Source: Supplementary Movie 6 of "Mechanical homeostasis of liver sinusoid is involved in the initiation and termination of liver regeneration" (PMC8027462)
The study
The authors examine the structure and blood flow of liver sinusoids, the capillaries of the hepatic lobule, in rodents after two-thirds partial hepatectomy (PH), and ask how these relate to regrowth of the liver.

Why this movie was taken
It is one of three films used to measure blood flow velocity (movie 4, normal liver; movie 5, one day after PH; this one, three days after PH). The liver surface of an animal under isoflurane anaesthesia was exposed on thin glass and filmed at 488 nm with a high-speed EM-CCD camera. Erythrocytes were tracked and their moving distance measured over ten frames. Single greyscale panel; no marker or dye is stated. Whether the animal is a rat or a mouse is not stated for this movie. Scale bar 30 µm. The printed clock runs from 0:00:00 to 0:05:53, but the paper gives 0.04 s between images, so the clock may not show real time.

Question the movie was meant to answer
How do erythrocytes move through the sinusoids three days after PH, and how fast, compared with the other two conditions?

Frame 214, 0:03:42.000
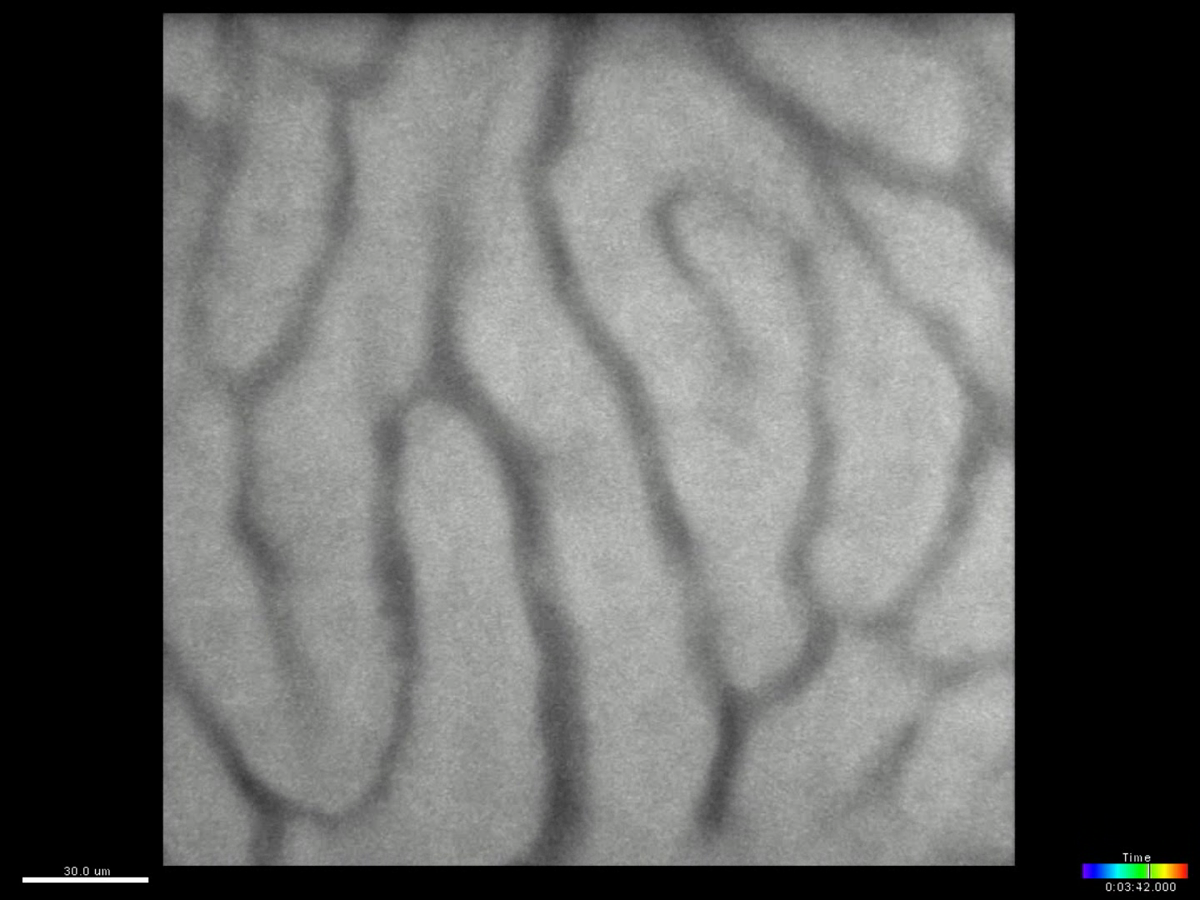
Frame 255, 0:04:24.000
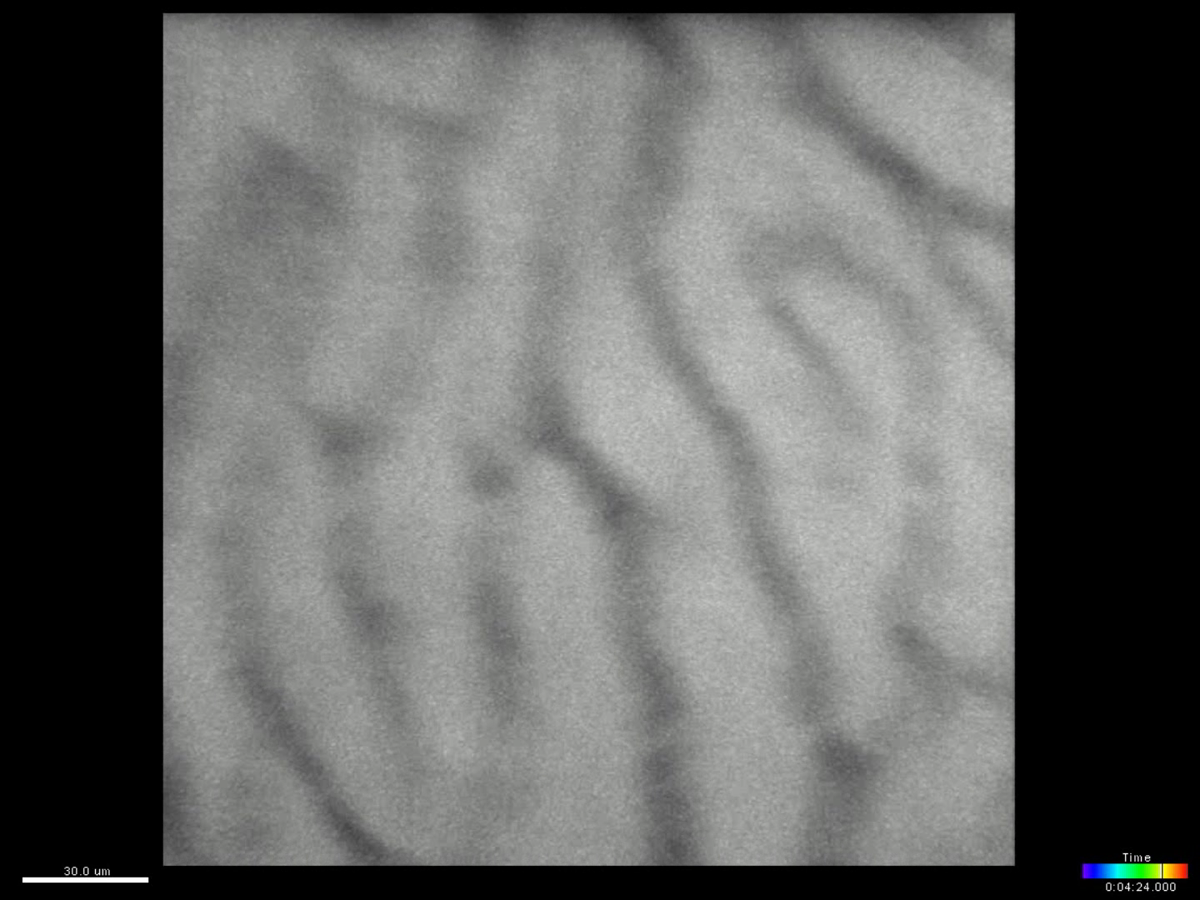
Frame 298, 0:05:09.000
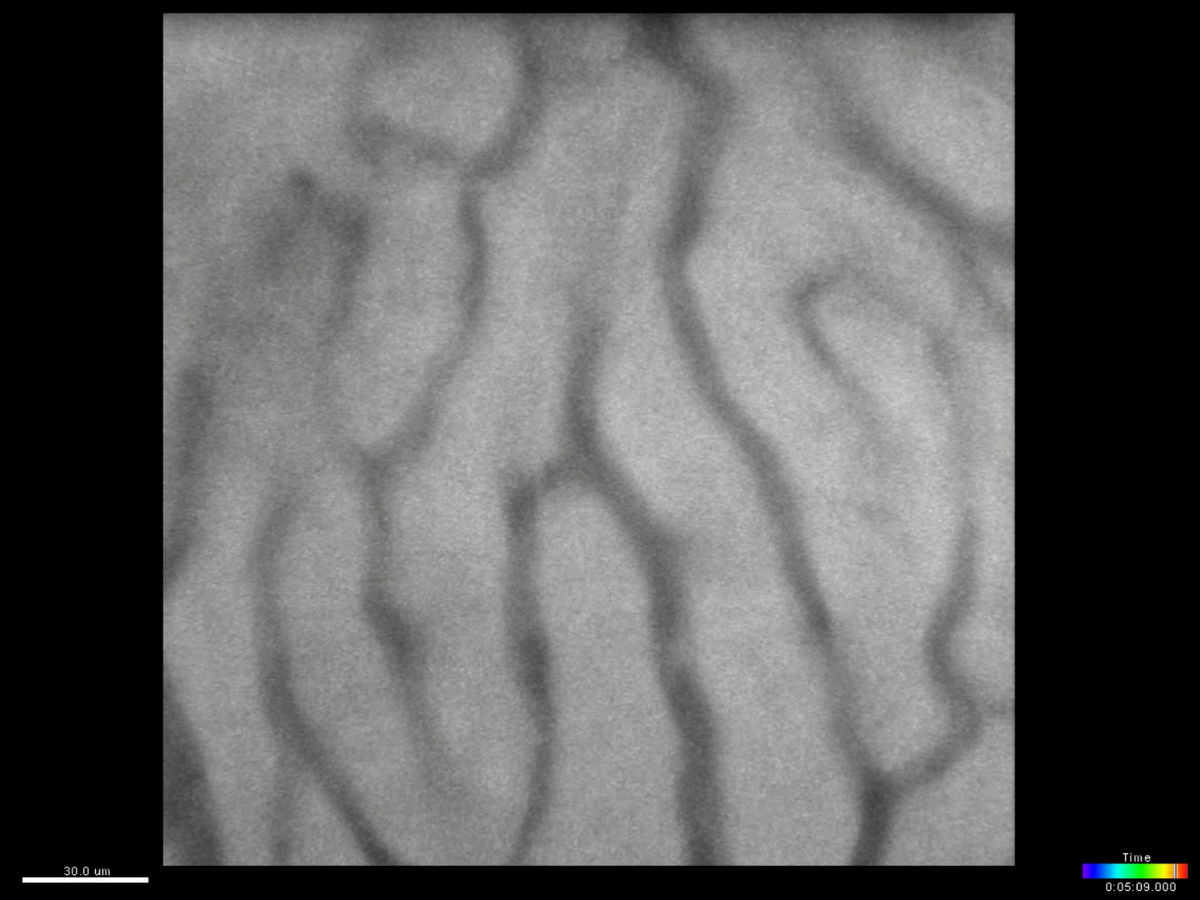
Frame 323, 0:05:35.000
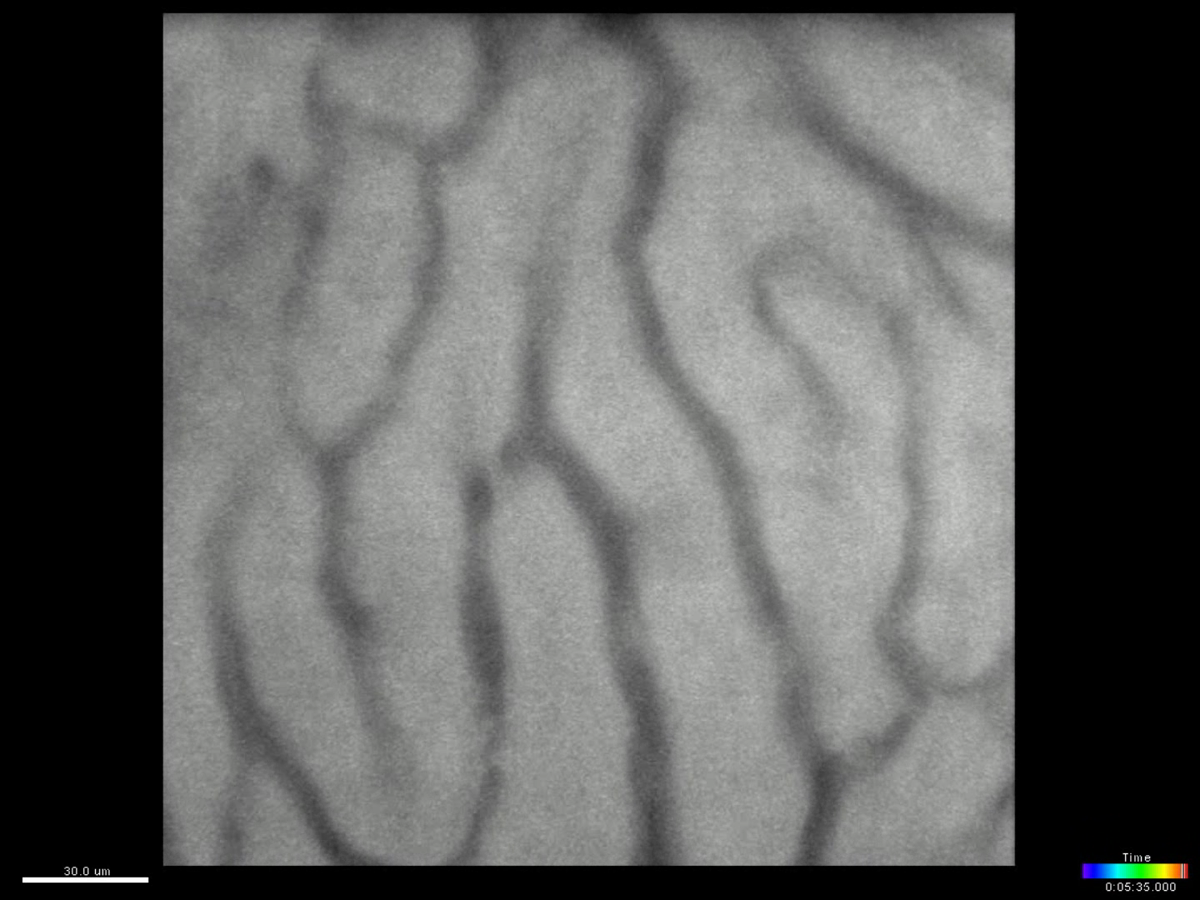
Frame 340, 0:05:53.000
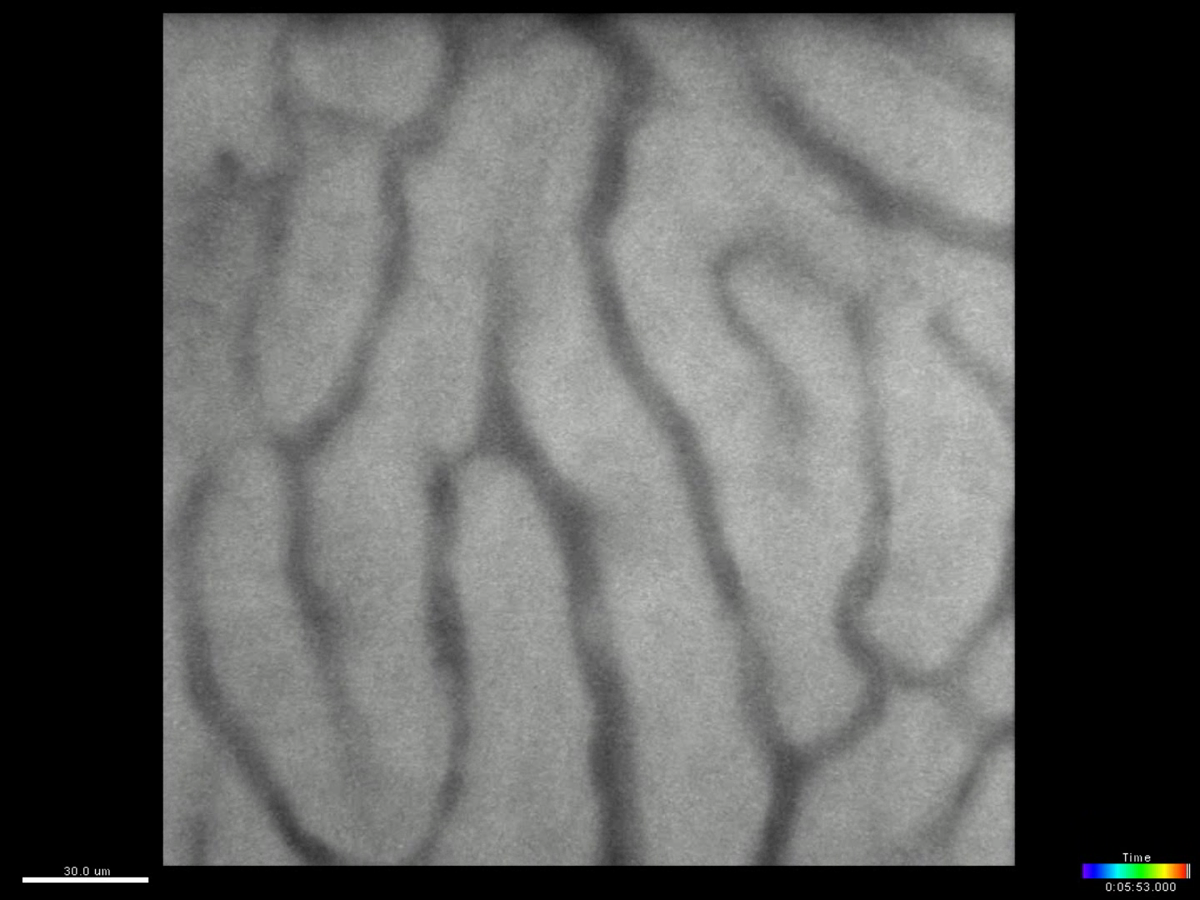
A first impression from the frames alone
One branch stalls with a blunt red-cell front while its neighbours keep flowing. Earlier, this branch carried a pale gap toward the wide sinusoid at about 0.12 mm/s (at 0.04 s per image). Near the end, red cells ahead of the gap clear, while the column behind slows and stops about 25 µm short of the junction. The stub is still sharp and the wide sinusoid still dark in the last frame, so defocus explains it poorly. This is the only clear single-branch stop between breaths. A leukocyte lodged in the pale stretch, an endothelial or Kupffer cell bulge, or equal pressure at both ends could cause it; none of these is visible. Leukocyte plugging would make local perfusion patchy in the regenerating bed even when mean flow is high.

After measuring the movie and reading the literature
One liver capillary stops while its neighbours flow
In one film of a regenerating rodent liver, blood in one tiny vessel stopped within a few camera frames just behind an unusually long pale gap, possibly an unlabelled white blood cell that got stuck, while blood in eight of nine other measured vessels kept moving until the film ended.

First, what could not be tested. The cause needs labelled leukocytes and a plasma dye, which this film lacks. Repetition needs a working search in the other films; mine missed the known stop, and movie 4 moves too much. So this report establishes one event: one branch, one movie.

What is seen. Near the end of the film, one thin branch stops. After removing tissue motion, its red cells and pale gaps run toward the wide oblique sinusoid in all nine quiet windows at 4.3-5.8 µm per frame, or 0.11-0.145 mm/s at the paper's 0.04 s. It is not slowing just before (5.3 µm/frame, frames 305-323). At frames 322-324 a pale stretch about 17 µm long enters, twice the longest seen there earlier. The red-cell front behind it slows within about four frames and halts 25-28 µm short of the wide sinusoid. To frame 340 the pattern in the stub is stationary, and the stretch ahead is paler than in all 233 earlier quiet frames. Eight of nine other vessels keep moving; the ninth, the lower-right limb at the upstream junction, creeps throughout the film. Contrast at the stub and junction is kept.

What is inferred. A pale cell, most simply a leukocyte, lodging in a narrow place fits best, at about 55%. It arrives with the flow, its length fits an 8-9 µm cell squeezed into a 5 µm tube, and the vessel looks narrowest just downstream.

What speaks against it. No cell outline is visible. The narrow stretch is always low in contrast. Red cells ahead of the gap seem to clear after the front has nearly stopped, which would fit plasma leaking past a plug, but the fading falls in frames 326-328, when contrast dips slightly elsewhere too. The pale run is uneven after the stop. Not every neighbour kept its speed: the short connector fell from 7.2 to 4.3 and the left vessel from 8.6 to 6.7 µm/frame, while the bottom-right rose from 4.8 to 9.1. With the near-stagnant limb, this gives a local change in pressure about 22%. Wall narrowing stays possible.

The flow figure and the passages I searched in the paper and supplements report only mean speeds. The nearest paper opened describes single-capillary stops in brain (PMC12340613); leukocytes halting in sinusoids is a known idea (PMC2409446). What remains new is one such stop seen frame by frame in a sinusoid three days after hepatectomy. It does not show that regeneration makes perfusion patchy; stops would have to be counted in normal, day 1 and day 3 livers.

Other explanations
1. Pressure balance or flow switching in the local network (about 22%). For: the lower-right limb joining upstream is nearly stagnant with slow drift in both directions; the connector slowed from 7.2 to 4.3 and the left vessel from 8.6 to 6.7 µm/frame, while the bottom-right rose from 4.8 to 9.1. Against: 5.3 µm/frame up to frame 323; abrupt stop coinciding with the longest pale run; five of eight vessels changed by less than 20%.
2. Local narrowing by an endothelial, Kupffer or stellate cell, or tissue compression (about 12%). For: would empty a fixed stretch. Against: the pale body was moving before the stop; no tissue jump then; breaths fall near 44-55, 142-170 and 252-268, and earlier frames at the same phase show no stop.
3. Flow unseen because of a dip out of focus or a hidden deeper exit (about 6%). For: contrast dip at 326-328. Against: the stretch was filled in all 233 earlier quiet frames, contrast then recovers, and the pattern in the stub is stationary.
4. Platelet clump, fibrin or rigid cell (about 5%): not separable without labels.
Frozen or repeated frames are excluded: minimum mean difference between successive frames 5.6.

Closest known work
Nearest opened: PMC12340613 (passages): transient stops of single brain capillaries, mostly one time point long, with local oxygen drop. Same: one capillary stops. Differs: mouse cortex, slower sampling. Left as new: only that one such stop, its approach and its onset, is seen frame by frame in a liver sinusoid three days after PH.
PMC2409446 (opened, passage): asks which leukocytes are transiently halted in sinusoids; so halting in sinusoids is a known idea. No red-cell stop or regeneration in the passage read.
PMC1550823 (opened, passages): rat liver intravital microscopy, erythrocyte velocity and leukocyte sticking in sepsis; no single stop in the passages read.
PMC2410252 (opened, passages): counts sinusoids with flow and adherent leukocytes after acetaminophen.
PMC10727591 (not opened; abstract): neutrophils accumulate in liver linked to failure after hepatectomy. PMC8962364 (not opened; abstract): brain stalls and leukocyte-endothelium contact.
From memory, not tested: intermittent sinusoidal flow and brief white-cell plugging in classical liver intravital work. Searches covered open titles and abstracts only.

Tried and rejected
Frozen frames, tissue-motion error and defocus were rejected as sole causes. Breathing phase: no matching stop earlier. The automatic stall search flagged 20 of 779 tests in this movie and 3 of 575 in movie 5; the flags cluster at field edges and were not confirmed as stops, and the known stop was missed, so both results are discarded. Its earlier version and the first registration returned nothing. Movie 4 was not quantified because of tissue motion.

